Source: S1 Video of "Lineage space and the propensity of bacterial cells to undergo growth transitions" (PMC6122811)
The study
The authors combine time-lapse microscopy of Escherichia coli with computer simulations of growing, dividing cells to study how growth is regulated in single cells and how it relates to their family tree.

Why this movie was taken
It is one of two experimental conditions. A lactose-sensitive strain, E. coli B REL606 lacI- PlacO1-GFP, is followed in a microfluidic plate with continuous flow of minimal medium containing 50 mg/ml lactose as the only carbon source (the other condition, filmed separately, is 2 mg/ml glucose). GFP is expressed constitutively and marks the cells (green on a blue background). The view is one panel, cropped around a microcolony that originates from a single cell, taken with a 100x oil objective. Orange lines and white dots are tracking and measurement overlays; the lines appear to mark cell length, and the dots are not explained. Images were captured every 5 min; the printed number is minutes after the first frame (0 to 1015). No scale bar is shown.

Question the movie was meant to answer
How do individual cells descended from one founder elongate and divide over time in high lactose, and how do they compare with one another?

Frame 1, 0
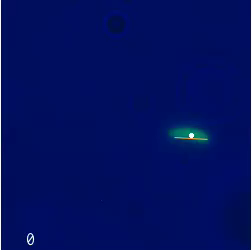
The system is one *E. coli* rod that should found a family of clonal cells. A rod elongates by inserting new wall along its sides while copying its chromosome, then builds an FtsZ-guided septum near its middle, so each daughter inherits one old pole, one new pole and a share of the cytoplasm.

Lactose is the only carbon source here. LacY brings it in together with protons, and LacZ splits it into glucose and galactose. Without the LacI repressor, these cells express the lac operon constitutively and cannot use that feedback to turn uptake down. In earlier work on a *lacI*⁻ REL606 strain, populations grew fastest at about 1–5 mg/ml lactose, while 50 mg/ml produced growth-arrested and dead subpopulations, attributed to toxic metabolite build-up or imported protons [PMC4820279]. The same pathway therefore both feeds and threatens the cells. The flow keeps the medium fresh, so the experiment can ask whether relatives keep growing alike or switch between growth states, and whether lineage predicts which.

At the start, the founder is a single short rod with no visible constriction, so division is not evidently under way. GFP fills it fairly evenly, showing that it has been expressing protein and retains its cytoplasm. Because GFP is constitutive and stable, its level reflects synthesis against dilution by growth, not lactose sensing. One frame cannot show whether the founder is growing or paused.

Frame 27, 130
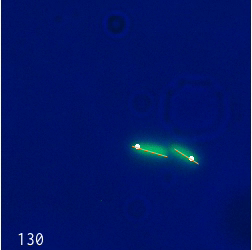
The founder has grown and divided, and both daughters are growing, so lactose entry and breakdown are supporting wall synthesis and division without an evident stall. The founder lengthened by about a quarter in 45 minutes, and by 55 it was tracked as two cells of nearly equal length, as expected from a mid-cell septum. Their facing ends are the new poles; the daughters then tilted out of line and a gap opened, suggesting that the wall between them had been split.

The sisters soon differ. The left one is about half again as long as at 65, the right about a quarter longer. Most of this gap appeared by 85, after which they grew at similar relative rates. This could reflect unequal inheritance or a brief lag in the right cell, but part may be tracking error. Both remain GFP-filled and look at least as bright as the founder, so synthesis probably keeps pace with dilution. Neither has visibly arrested.

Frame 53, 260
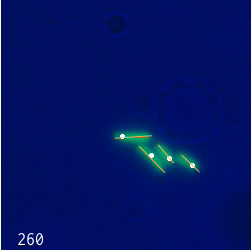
The founder's two daughters have both divided, and the four granddaughters now separate by branch: one pair keeps growing while the other slows nearly to a halt. The right daughter is tracked as two by 155 and the left by 160, about 100 minutes after the first division, so the branches' cell cycles were still closely timed. I should soften my earlier note: the right daughter's measured length had nearly caught up by 150, so the early sister difference was transient or partly tracking error.

The left pair were born longer and are now about half again their length at 175. The right pair lengthened until about 215, then barely changed through 260, while the left pair gained another 20 to 25 percent. Because sisters match better than cousins, and flow supplies all four, an inherited difference is plausible, perhaps in Lac protein content or proton gradient, though shared birth size could contribute. The slow cells keep their GFP, so they have not lysed, and a reversible slowdown or measurement error remains possible.

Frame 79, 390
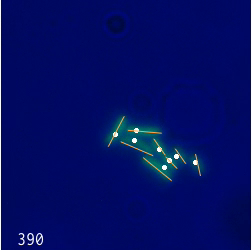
The slow branch has resumed growth, so its stall was temporary or exaggerated by tracking; every granddaughter has now divided, making eight cells. Both stalled cells lengthened by roughly 15 to 25 percent by 280, showing that they still had enough energy for wall synthesis.

The branches now run on different schedules. The left pair divided together between 280 and 305. On the right, the outer cell followed between 325 and 345, but its sister kept elongating and divided only between 370 and 390. Even sisters have therefore diverged, so a shared inherited state cannot be the whole story; chance differences in Lac proteins, energy state or septum assembly probably contribute.

Left-branch daughters have lengthened by about 30 to 65 percent since 305, while right-branch newborns are much shorter. Fluorescence has faded across both branches, so GFP may no longer be keeping pace with dilution, though photobleaching could also explain this. No cell has visibly lysed.

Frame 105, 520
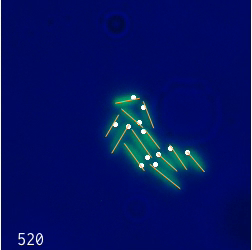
The left branch has completed another round of division while the right branch has not, so the two lineages now run at clearly different tempos. All four left-branch cells divided between 390 and 455, making eight daughters. The four right-branch cells remain undivided at 520, and their older pair has gone at least 175 minutes since birth, longer than any left-branch cycle just completed.

They are not arrested: two of the four have lengthened by more than half since 390, whereas the outermost shows little net gain. Slower wall synthesis, delayed septation or small birth size could hold them back, perhaps through an inherited Lac or energy state. Left-branch newborns are mostly elongating, by roughly 20 to 55 percent since 455, also unevenly.

Fluorescence has recovered, even in the uppermost, isolated cell, so the earlier fading was not simply progressive dilution or bleaching; renewed GFP accumulation or a focus change could explain it. Growing cells now crowd side by side, probably turning one another by contact.

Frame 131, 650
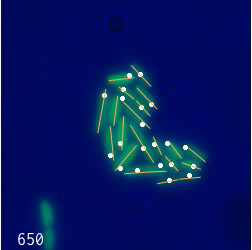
The family grows from twelve tracked cells to twenty-one, and growth still separates mainly by branch. The fast left branch doubles from eight cells to sixteen. Its members include the long cell along the lower edge, whose daughters, born by 545, elongate readily and have both split again by 650. The slow right branch manages only two divisions, by 580 and 605, so septation there was delayed, not blocked. Its four newborns then stay short, and the outermost right cell gains no clear length.

The remaining right-branch cell, the innermost, is lost between 540 and 545. Its whole GFP-filled body disappears within five minutes while its neighbours stay in place. Detachment into the flow or abrupt lysis would both do this, and no visible remnant separates them.

The fast branch has a slow member too. The uppermost cell has not lengthened since 520 and stays the brightest, so it has not lysed; GFP synthesis without dilution by growth would explain this, as would focus. In other work with this strain, slow or non-growing cells in high lactose also carry more GFP [PMC4820279]. Its energy state may have fallen under lactose, but a fluctuation in Lac proteins alone could also do it.

The untracked pair seen since 600 probably drifted in with the flow, since it appeared apart from the colony and no tracked cells disappeared at that time.

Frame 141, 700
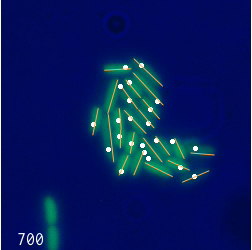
The fast-growing cells are dividing in a burst while slower relatives lag, so lactose still supports growth very unevenly. Five cells, all of the fast left branch and among the longest at 650, split by 700: one by 660, three by 670 and one by 695. Length does not set timing alone: two neighbours matched at 650, yet one divided while the other reached nearly 1.5 times its length undivided, perhaps because its septum assembled later.

The slow right branch divides nowhere in this interval. Its short cells were slow rather than arrested; those still followed lengthened by roughly 15 to 20 percent, while the outermost cell did not grow. The bright uppermost cell gained at most 10 percent, while its neighbour gained over a third.

Twenty-one tracked cells became only 23, not 26. A fast-branch newborn on the lower edge was lost by 670, a short right-branch cell by 675 and a left-edge daughter by 685, the last probably swept off by flow. Blurred, untracked GFP near the right arm from 675 suggests a cell tilted or out of focus, so these losses need not mean lysis.

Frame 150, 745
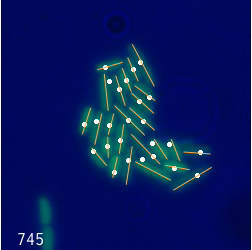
The burst of division has given way to uneven elongation, so most cells are between septations while some barely grow. Only the two longest cells at 700 divide, one on the left edge by 710 and one near the top by 720, taking the tracked family from 23 to 25 with no losses.

The left-edge division was unequal: the longer daughter gained roughly 15 percent while its shorter sister hardly grew. The top cell's daughters were born nearly equal and elongated similarly. Their undivided neighbour is now longer than their mother was shortly before dividing, again suggesting that length alone does not trigger septation.

In the right arm, one lower cell has lengthened by about half while several close neighbours show almost no gain. Fresh medium reaches all of them, so differences in Lac proteins or energy state are plausible.

GFP fades in growing cells, the non-growing uppermost cell and the untracked pair alike, so bleaching or focus is likelier than growth dilution alone.

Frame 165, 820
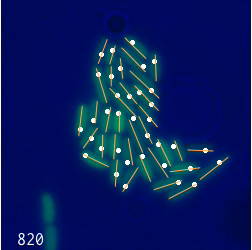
A second, larger burst of division takes the family from 25 to 36 tracked cells, with eleven septations and no track losses, so lactose is still fuelling wall growth in most of the colony. Four cells have split by 760, one more by 770, three by 780 and two by 795; after a pause, the last splits by 820.

The right arm holds two lineages that behave differently side by side. Its two long lower cells divide, and each daughter pair already totals nearly half again the mother's length at 745; by continuous position these descend from the fast left branch. The four remaining slow-branch cells lie just above them and have not divided since 605: two gain roughly 15 to 20 percent, while the outermost cell and a short neighbour gain nothing. Sharing the same flow, they still differ by ancestry, so an inherited state is favoured over local supply.

The fast branch is not uniform either. Near the top, the uppermost cell and the long one below it also stay the same length. That long cell remains undivided while cells shorter at 745 split, so a stalled growth state probably outweighs size.

GFP has brightened in some left-side cells, including a short newborn that barely elongated. Accumulation without dilution could explain this, as could focus; irreversible bleaching alone cannot account for the earlier dimming.

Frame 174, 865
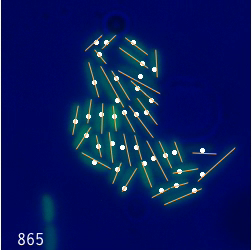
The colony is mostly elongating between septations, with fast and stalled cells side by side. Tracked cells rise from 36 to only 37: two divide at the end, by 865, while one short cell near the top is lost by 830, through lysis, drift or overlap. One divider, in the colony's middle, had lengthened by over 40 percent first, the other, in the lower right arm, by about 30.

The right arm holds some of the fastest growers, but these belong to the fast branch. Two of its undivided lower cells gain roughly 35 to 40 percent, while the slow-branch cells beside them, the outermost and its short neighbours, gain nothing. Local lactose supply is an unlikely cause; inherited Lac or energy states remain plausible.

The uppermost cell and the long one below it remain stalled. Small cells beside them swing round without elongating, probably pushed by growing relatives.

The bright left-side newborn lengthens by about a quarter, so its pause was brief. GFP brightens until 840, then dims in growing and stalled cells alike, favouring focus over my earlier accumulation explanation.

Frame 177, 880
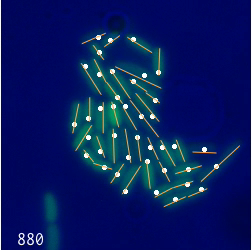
Growth and septation continue in most of the colony while one cell near the top drops out. The tracked family goes from 37 to 40: four cells divide, one in the upper middle by 875 and three along the lower side by 880, and one is lost.

The lost cell lay inside the upper right edge, across from the stalled uppermost cell. It had lengthened by roughly half between 745 and 835 and little since, so it had slowed before it went. It was still tracked at 875, but by 880 its GFP signal is gone too, with its neighbours still in place. Lysis under lactose stress is possible, yet abrupt detachment into the flow would look the same. The long stalled cell below the uppermost one is a different cell and is still present.

Division size varies widely. The lower-left cell splits at roughly two-thirds the length of two cells that keep elongating undivided, one below the gap and one on the right arm. Septum timing therefore differs between relatives, perhaps through division-protein levels or chromosome replication.

Another mid-colony cell gains nearly a fifth, while the brightest cell gains almost nothing. GFP accumulating without dilution could explain its brightness relative to neighbours.

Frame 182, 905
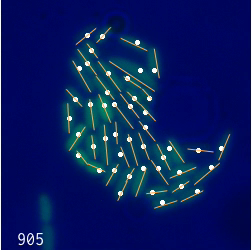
Growth in the colony stays uneven: five cells divide without losses, taking the tracked family from 40 to 45. The long right-arm cell splits by 885, two mid-colony cells by 890, another by 895 and a lower cell by 905. Four of these daughter pairs already total roughly 15 to 30 percent more than their mothers measured at 880, so wall synthesis continues through septation there. The very long cell below the gap gains under 10 percent and still has not split, so its septum, growth or both may be delayed.

Several left-edge neighbours now gain no measurable length, although cells there elongated readily earlier. One swings outward without lengthening, probably pushed by growing relatives. Stalling therefore affects formerly growing regions too, perhaps as Lac uptake or energy state shifts within single cells. The uppermost cell remains stalled.

The brightest cell lengthens by about a fifth, mostly after 895, so its earlier stall was probably brief, not an arrest.

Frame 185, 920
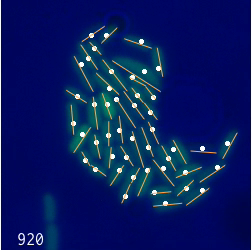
The colony is back between septations: growth continues in perhaps a third of the cells, but only one divides, taking the tracked family from 45 to 46 with no losses. The divider, on the left side below the brightest cell, lengthens by almost a tenth and splits by 915 into nearly equal daughters, as a mid-cell septum should produce. The very long cell below the gap is already about 1.4 times that mother's length, yet gains only about 5 percent and stays undivided, so delayed septation is probably part of its state.

Several interior cells and two on the lower right gain about 10 to 20 percent. Others on the left edge and in the right arm gain almost nothing, and most uppermost cells show no clear growth. Such mixing favours cell-specific Lac or energy states over uneven supply.

The brightest cell measures about 10 percent shorter by 910 and stays so, hence its late elongation in my last note was probably largely tracking error.

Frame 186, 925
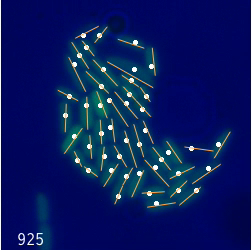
The colony gets through these five minutes without a division or a loss, leaving 46 tracked cells between septations. A cell doubling in about 100 minutes, close to the early cycles here, would lengthen by only 3 to 4 percent in this time, and any real growth is hidden by measurement scatter. Several rods, including the very long one, measure about 10 percent shorter, while others in the interior, lower edge and right arm measure about 10 percent longer. Loss of turgor could shorten a cell, but with neighbours going both ways and all keeping their GFP, tracking error is likelier.

This weakens my last note: 5 to 10 percent changes there cannot separate growing from stalled cells. The very long cell's undivided state stands, and its body looks curved, so a straight line may understate its length.

The untracked pair moves with the whole colony, so the shift is stage drift, not pushing by growth.

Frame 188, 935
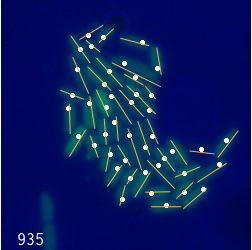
The colony loses two cells at its lower-left edge without any division, so the tracked family falls from 46 to 44. Both short cells lie end to end and still hold GFP at 930, but are gone by 935. They are probably sisters from the short mother that split around 880, though I infer this from position. Detachment of a connected pair into the flow would explain their joint loss. Lysis, perhaps after lactose influx drained their proton gradient, is the alternative: only faint specks of GFP remain near their place, too dim to identify as debris or a cell out of focus. If they lysed, related cells failing together would fit a shared inherited state, but one pair cannot show this.

The other cells keep their GFP and neighbours. A left-edge cell and one in the lower right measure about 10 percent longer, within the known tracking scatter. The very long cell remains undivided.

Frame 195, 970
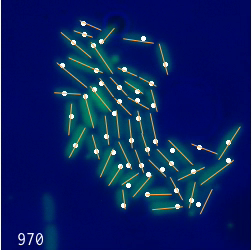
The colony's interior is growing and dividing strongly while its longest member fails. Five mid-colony and lower cells divide, one by 945, three by 960 and one by 970, and their daughter pairs total roughly 20 to 40 percent more than the mothers at 935, beyond tracking scatter. With one loss, the tracked family rises from 44 to 48.

The lost cell is the very long one below the gap, so its delayed septum never completed. Its GFP body dims by 960, when a compact bright spot appears near one end, and the body and its track are gone by 965. This favours lysis over detachment: a ruptured envelope would release soluble GFP and leave a remnant. Lactose stress is a plausible cause, though unproven. Its neighbours then shift into the vacated space. A lower-right cell of the fast branch dims abruptly between 955 and 960, and small GFP spots later lie nearby, so it may be failing too.

One short cell of the slow branch, almost unchanged from 605 to 880, has been lengthening since and measures about 17 percent longer than at 935, so its slow state looks reversible. The outermost right cell gains about as much, but it is a daughter of the long fast-branch cell that split by 885, so its growth is not a recovery.

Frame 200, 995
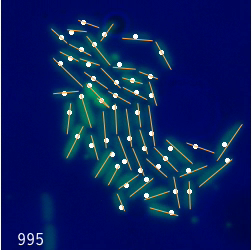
Elongation continues through most of the colony's interior while one more member fails, so lactose still sustains vigorous wall synthesis next to cell loss. The failing cell is the dim lower-right one. Its track is gone by 980, leaving only a compact GFP spot that drifts outward. Loss of soluble GFP before the track ended favours lysis, though a detached cell cannot be excluded.

Three divisions bring the tracked family from 48 to 50. Two long upper-left cells split by 985 and 990 into nearly equal pairs, totalling roughly 10 to 20 percent more than their mothers at 970. The brightest cell is tracked as two by 995, but the fitted lines overlap, so its septation is provisional.

Several interior rods lengthen by 20 to 30 percent without dividing, while the uppermost cell and two left-edge cells show no clear gain. The outermost right cell gains about another 14 percent, as expected of a fast-branch cell still between septations.

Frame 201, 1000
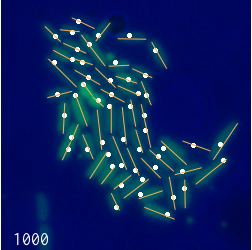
Septation finishes in two more well-separated cells, one low on the left edge and one in the interior beside the gap, taking the tracked family from 50 to 52 with no losses. Each daughter pair spans only 7 to 8 percent more than its mother at 995, within tracking scatter, so the cells mainly partitioned length already built. The brightest cell stays tracked as two, now with less overlap, which supports its provisional division.

Size again fails to set timing alone: the outermost right cell is slightly longer than either mother was, yet stays undivided. It has lengthened by more than half since about 905, so wall growth is not what holds it back; chromosome replication or FtsZ assembly may lag. Five minutes without further gain is too short to call a pause.

The GFP spots near the failed lower-right cell hold their place relative to the colony as the whole view drifts. Adhering remnants would behave this way, modestly favouring lysis, although an attached, dying cell remains possible.

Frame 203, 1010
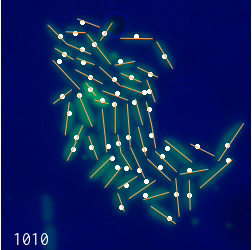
The colony's interior keeps building wall and completes one more septation, while growth elsewhere stays patchy; the tracked family rises from 52 to 53 with no losses. The divider, in the lower interior, splits by 1010 into nearly equal daughters totalling only about 4 percent more than their mother at 1000, so the septum mainly partitioned existing length. Two longer rods beside it remain undivided.

Several interior and lower-right cells lengthen by roughly 10 to 20 percent. Individual values approach tracking scatter, but the shared direction among neighbours supports real growth. The uppermost cell gains nothing, and the outermost right cell barely changes.

The brightest cell's two halves now lie at an angle, with their fitted lines apart since 1005. This makes its division, which I had called provisional, much more secure. Growing neighbours may be buckling the sisters at their new poles. Both stay bright, as expected if they shared one GFP-rich cytoplasm.

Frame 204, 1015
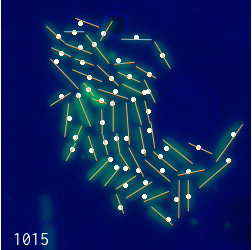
The colony finishes the movie still septating: one interior cell just below the bright sister pair divides, taking the tracked family from 53 cells to 54, with no losses. Its daughters split roughly 55:45 and total only about 5 percent more than their mother, so the septum again mainly partitioned existing length. A rod two places along had matched that mother's length yet stays undivided, so septum timing still differs between close relatives.

Most other lengths change within tracking scatter. The outermost right cell gains nothing, and the bright sisters stay apart without elongating.

Overall, one founder leaves 54 tracked cells in 1015 minutes, averaging about 175 minutes per net doubling, although the founder's daughters needed only about 100. The branches contribute very unequally: by continuous position, about 50 cells descend from the founder's left daughter and only four from the right, none of which has divided since 605. Ten lost tracks explain part of the slow average; slow or pausing cells probably explain most. High lactose therefore sustains growth, but unevenly. Some slow cells resumed elongation, so the state can reverse, yet it runs strongly in one lineage; Lac or energy differences are plausible but unmeasured here.

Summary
A single *E. coli* rod uses lactose, imported by LacY and split by LacZ, to build wall and divide at mid-cell, leaving 54 tracked descendants by 1015 minutes. The founder divided by 55, and both daughters by 160. Their branches then separated: the right one nearly stopped at 215–260, resumed by 280, and made its last two divisions by 580 and 605. Later bursts (650–700, 745–820) came entirely from the left branch, including the fast cells along the lower right arm. By continuous position, about 50 final cells descend from the left daughter and only four from the right. Ten tracks were lost, two of the right branch (by 545 and 675) and eight of the left; two of these (gone by 965 and 980) lost GFP first, which suggests lysis. The average was about 175 minutes per net doubling, against about 100 for the founder's daughters.

Recovery is possible but rare here. The right branch resumed at 280, and one of its short cells, nearly unchanged from 605 to 880, then lengthened by about half by 1015. The outermost right cell that elongates late is a fast-branch daughter of the cell that split by 885. The old outermost cell is probably the faint rod beside it, no longer at 1015 than at 520, though it may have been swapped with a slow-branch sister's daughter around 675.

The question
The movie answers this well for one family. Relatives in high lactose elongate and divide near mid-cell, but at different tempos, and ancestry predicts much of the difference: the branches diverge by 260, number eight against four at 520, sixteen against five at 650, and about fifty against four at the end, although both meet the same flow. Inheritance is not everything. Within the fast branch, the uppermost cell (born by 440) barely lengthens after 490, and the long cell below it stays undivided from 565, while close relatives keep dividing. Length alone does not predict division. In the separately filmed glucose colony, two cells become about 78 in 435 minutes, roughly 80 minutes per doubling, when this family has 11. That fits earlier work in which 50 mg/ml lactose slowed populations by arresting or killing a fraction of cells [PMC4820279]. One colony per condition, length errors near 10 percent and crowding limit how strongly lactose itself, or lineage, can be blamed.

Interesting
1. The very long cell below the gap stayed undivided (880, 935), then lost its GFP body between 955 and 965, leaving a compact spot; a lower-right cell dimmed abruptly between 955 and 960. Blocked septation may precede lysis. Lysis is fairly likely; the link to lactose is a guess. Propidium iodide, a membrane-potential dye and labelled FtsZ would test it.

2. The untracked pair hardly grows after it appears at 600, yet its GFP rises until about 690 and then falls to about a third by 1015. Its swings before about 870 parallel the colony's, so focus or exposure contributes; growth cannot dilute it, so the later loss is probably bleaching, reduced synthesis or leakage. Varying the exposure, adding a viability dye and switching to glucose would separate dormancy from death.

3. One mid-colony cell, the brightest from about 840, lengthened by roughly half by 990 and left two bright, short daughters. In this strain slow or non-growing cells carry more GFP [PMC4820279], so slow growth may let GFP accumulate, though it was not arrested and focus could contribute. A second constitutive reporter with tagged LacY or LacZ, imaged in z-stacks, would show whether expression tracks growth.

